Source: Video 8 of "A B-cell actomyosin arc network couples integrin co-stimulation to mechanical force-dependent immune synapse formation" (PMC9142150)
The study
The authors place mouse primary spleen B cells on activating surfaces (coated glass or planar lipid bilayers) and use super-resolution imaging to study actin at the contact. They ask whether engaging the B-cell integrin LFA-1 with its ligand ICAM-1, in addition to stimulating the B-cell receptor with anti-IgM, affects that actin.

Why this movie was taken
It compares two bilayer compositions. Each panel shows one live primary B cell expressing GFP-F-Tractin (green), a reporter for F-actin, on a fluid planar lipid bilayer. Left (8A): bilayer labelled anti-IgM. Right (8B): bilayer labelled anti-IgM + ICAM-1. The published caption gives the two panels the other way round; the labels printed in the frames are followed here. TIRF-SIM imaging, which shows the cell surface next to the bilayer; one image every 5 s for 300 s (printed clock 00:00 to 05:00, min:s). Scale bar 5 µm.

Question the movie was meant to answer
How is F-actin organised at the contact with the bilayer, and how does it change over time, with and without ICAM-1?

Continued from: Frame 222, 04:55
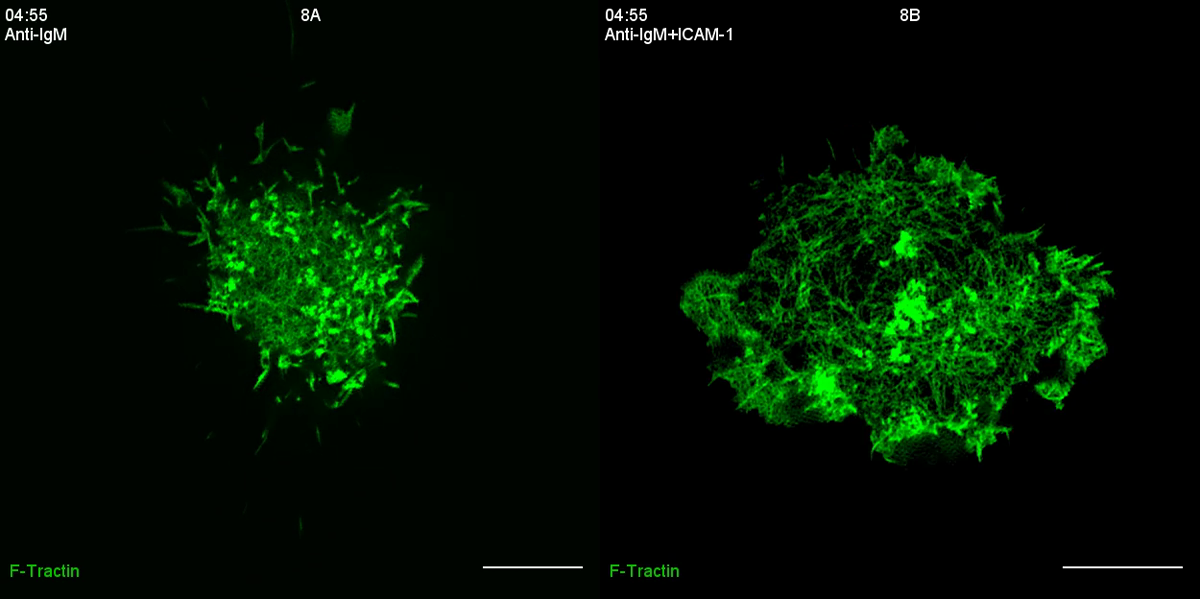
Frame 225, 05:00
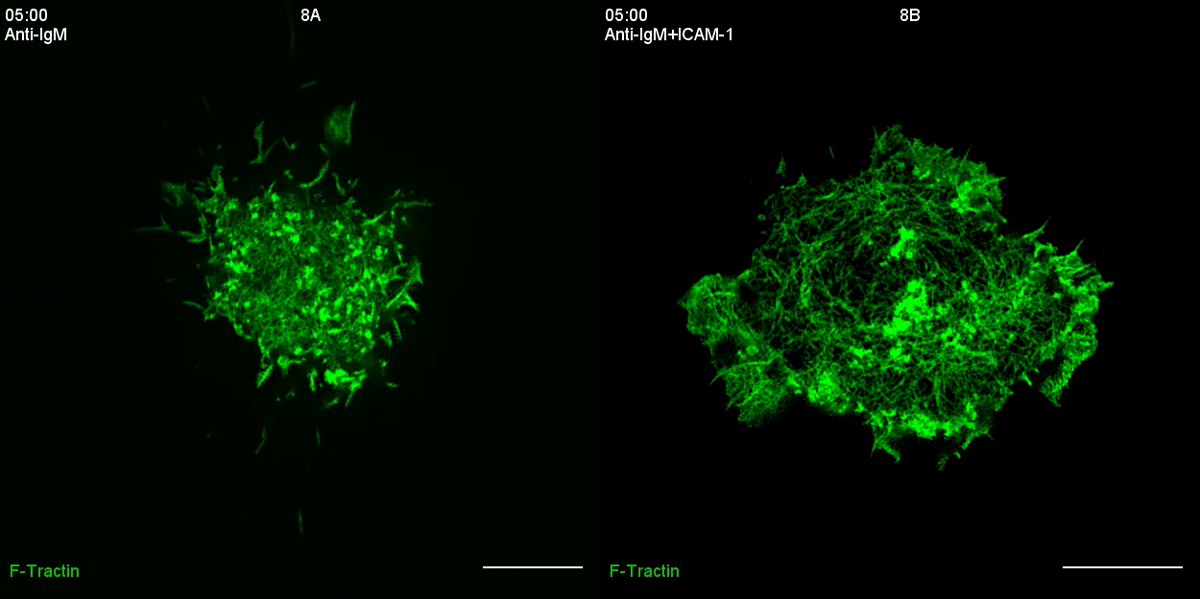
With ICAM-1, the B cell keeps remodelling its margin to the last frame. The upper and upper-right lobes fuse within 5 s as F-Tractin mesh fills the notch between them and a clump builds at the base, probably through Arp2/3-driven branching. The bottom lobe's haze disappears, leaving spikes beyond a dense actin band, so its membrane has probably now lifted after losing filaments. The lower-left clump loosens and the sheet beside it withdraws. Inside, long bundles arch more distinctly over the sparse centre and still drift inward, while the upper and central foci change shape almost in place.

On anti-IgM alone, the foci shrink again over a finer mesh, and the upper patch lengthens.

Over five minutes, the cell with ICAM-1 combined broad, shifting lobes, recurring arcs and an uninterrupted inward flow of actin toward a sparse centre. The anti-IgM cell kept a compact, clumpy contact with at most weak, intermittent inward drift. This fits LFA-1 promoting spreading, arc organization and organized centripetal flow, but one cell per condition cannot establish it, and the movie does not show whether myosin pulls the arcs.

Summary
A B cell meeting surface-bound antigen flattens into a synapse. From other work, Arp2/3-branched actin pushes its edge out, while formin-made filaments and myosin II form contractile arcs inside (T cells, PMC5560663). F-Tractin reports filaments only, so assigning structures to these machines is inference.

Both cells had already spread at 00:00. On anti-IgM alone, the cell kept a compact dense contact of roughly 70–80 µm², about 10–12 µm across, with clumps and foci alternating with finer mesh and spikes around it. It repeatedly extended a lobe below: lost by 00:30, back by 01:20, actively spreading by 02:00, and largely gone by 03:10. Its interior showed little net flow, apart from brief drawing-in at 0.2–0.3 µm/min around 01:00–01:40.

With ICAM-1, the cell held a broader contact of roughly 140–150 µm². Its lobes extended and withdrew within 5–20 s, yet the contact hardly changed size because the network flowed inward from every side throughout: about 0.7–1 µm/min near the edge, 0.4–0.6 µm/min among the arcs and nearly zero at the sparse centre. Bundles curved around that centre, traced their most complete oval at 02:55–03:10, blurred by 03:25, and arched over it again at 04:55–05:00. The centre stayed open while bundles streamed toward it, so arriving filaments are probably lost at its border.

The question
The movie answers partly. On anti-IgM alone, F-actin forms a clumpy mesh with foci and spikes, and no arcs appear in any frame (compare 00:00, 02:40 and 05:00). With ICAM-1, F-actin forms a continuous filament network with long curved bundles, foci and shifting lobes, and it moves steadily toward the centre. Arcs show best at 00:45, 02:55–03:10 and 05:00, but are intermittent and incomplete. On glass, the study's ICAM-1 cell (Video 2) has much denser concentric arcs, with inward flow of similar speed. In A20 B cells, LFA-1 engagement also promotes myosin-rich arcs (PMC10705906).

This fits LFA-1 engagement promoting spreading, arcs and organized inward flow, but cannot establish it: there is one cell per condition, early spreading is missing, and the caption reverses the panel labels. Inward flow itself does not require ICAM-1, since the study's anti-IgM cell on glass (Video 1) also shows it; a fluid bilayer without ICAM-1 may simply give too little grip. Without a myosin or antigen marker here, the movie shows inward movement but not whether myosin contraction or edge polymerization drives it, nor antigen transport.

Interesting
1. With ICAM-1, interior foci grow and dissolve almost in place while bundles flow past them (01:20, 03:00–03:25). In other B-cell synapses, such foci are Arp2/3-made, sit among formin-made filaments and take part in antigen extraction (PMC6917489). Local turnover is fairly secure; function here is a guess. Test: image Arp2/3, myosin IIA and labelled anti-IgM together, then add CK-666.

2. Inward flow slows from edge to centre, so the network must be compacted or disassembled on the way, most of all at the inner border. The speed gradient is secure; its motor is unknown. Test: compare flow profiles after blebbistatin, formin inhibition and CK-666.

3. At the ICAM-1 margin, dense clumps often precede spreading sheets (02:10–02:25, 03:25–03:40, 03:55–04:10), although the order reverses at 02:25–02:40 and 04:20–04:25. This could reflect excitable polymerization bursts. Confidence is moderate. Test: correlate F-Tractin, a WAVE-complex reporter and edge velocity at faster frame rates.

4. On anti-IgM alone, a lobe keeps returning to the same flank and failing. The cell may retain a preferred protrusion site but lack anchorage. The recurrence is clear; the cause is uncertain. Test: add a membrane marker or interference reflection to separate lifting from disassembly, then vary ICAM-1 density or block LFA-1 across many cells.

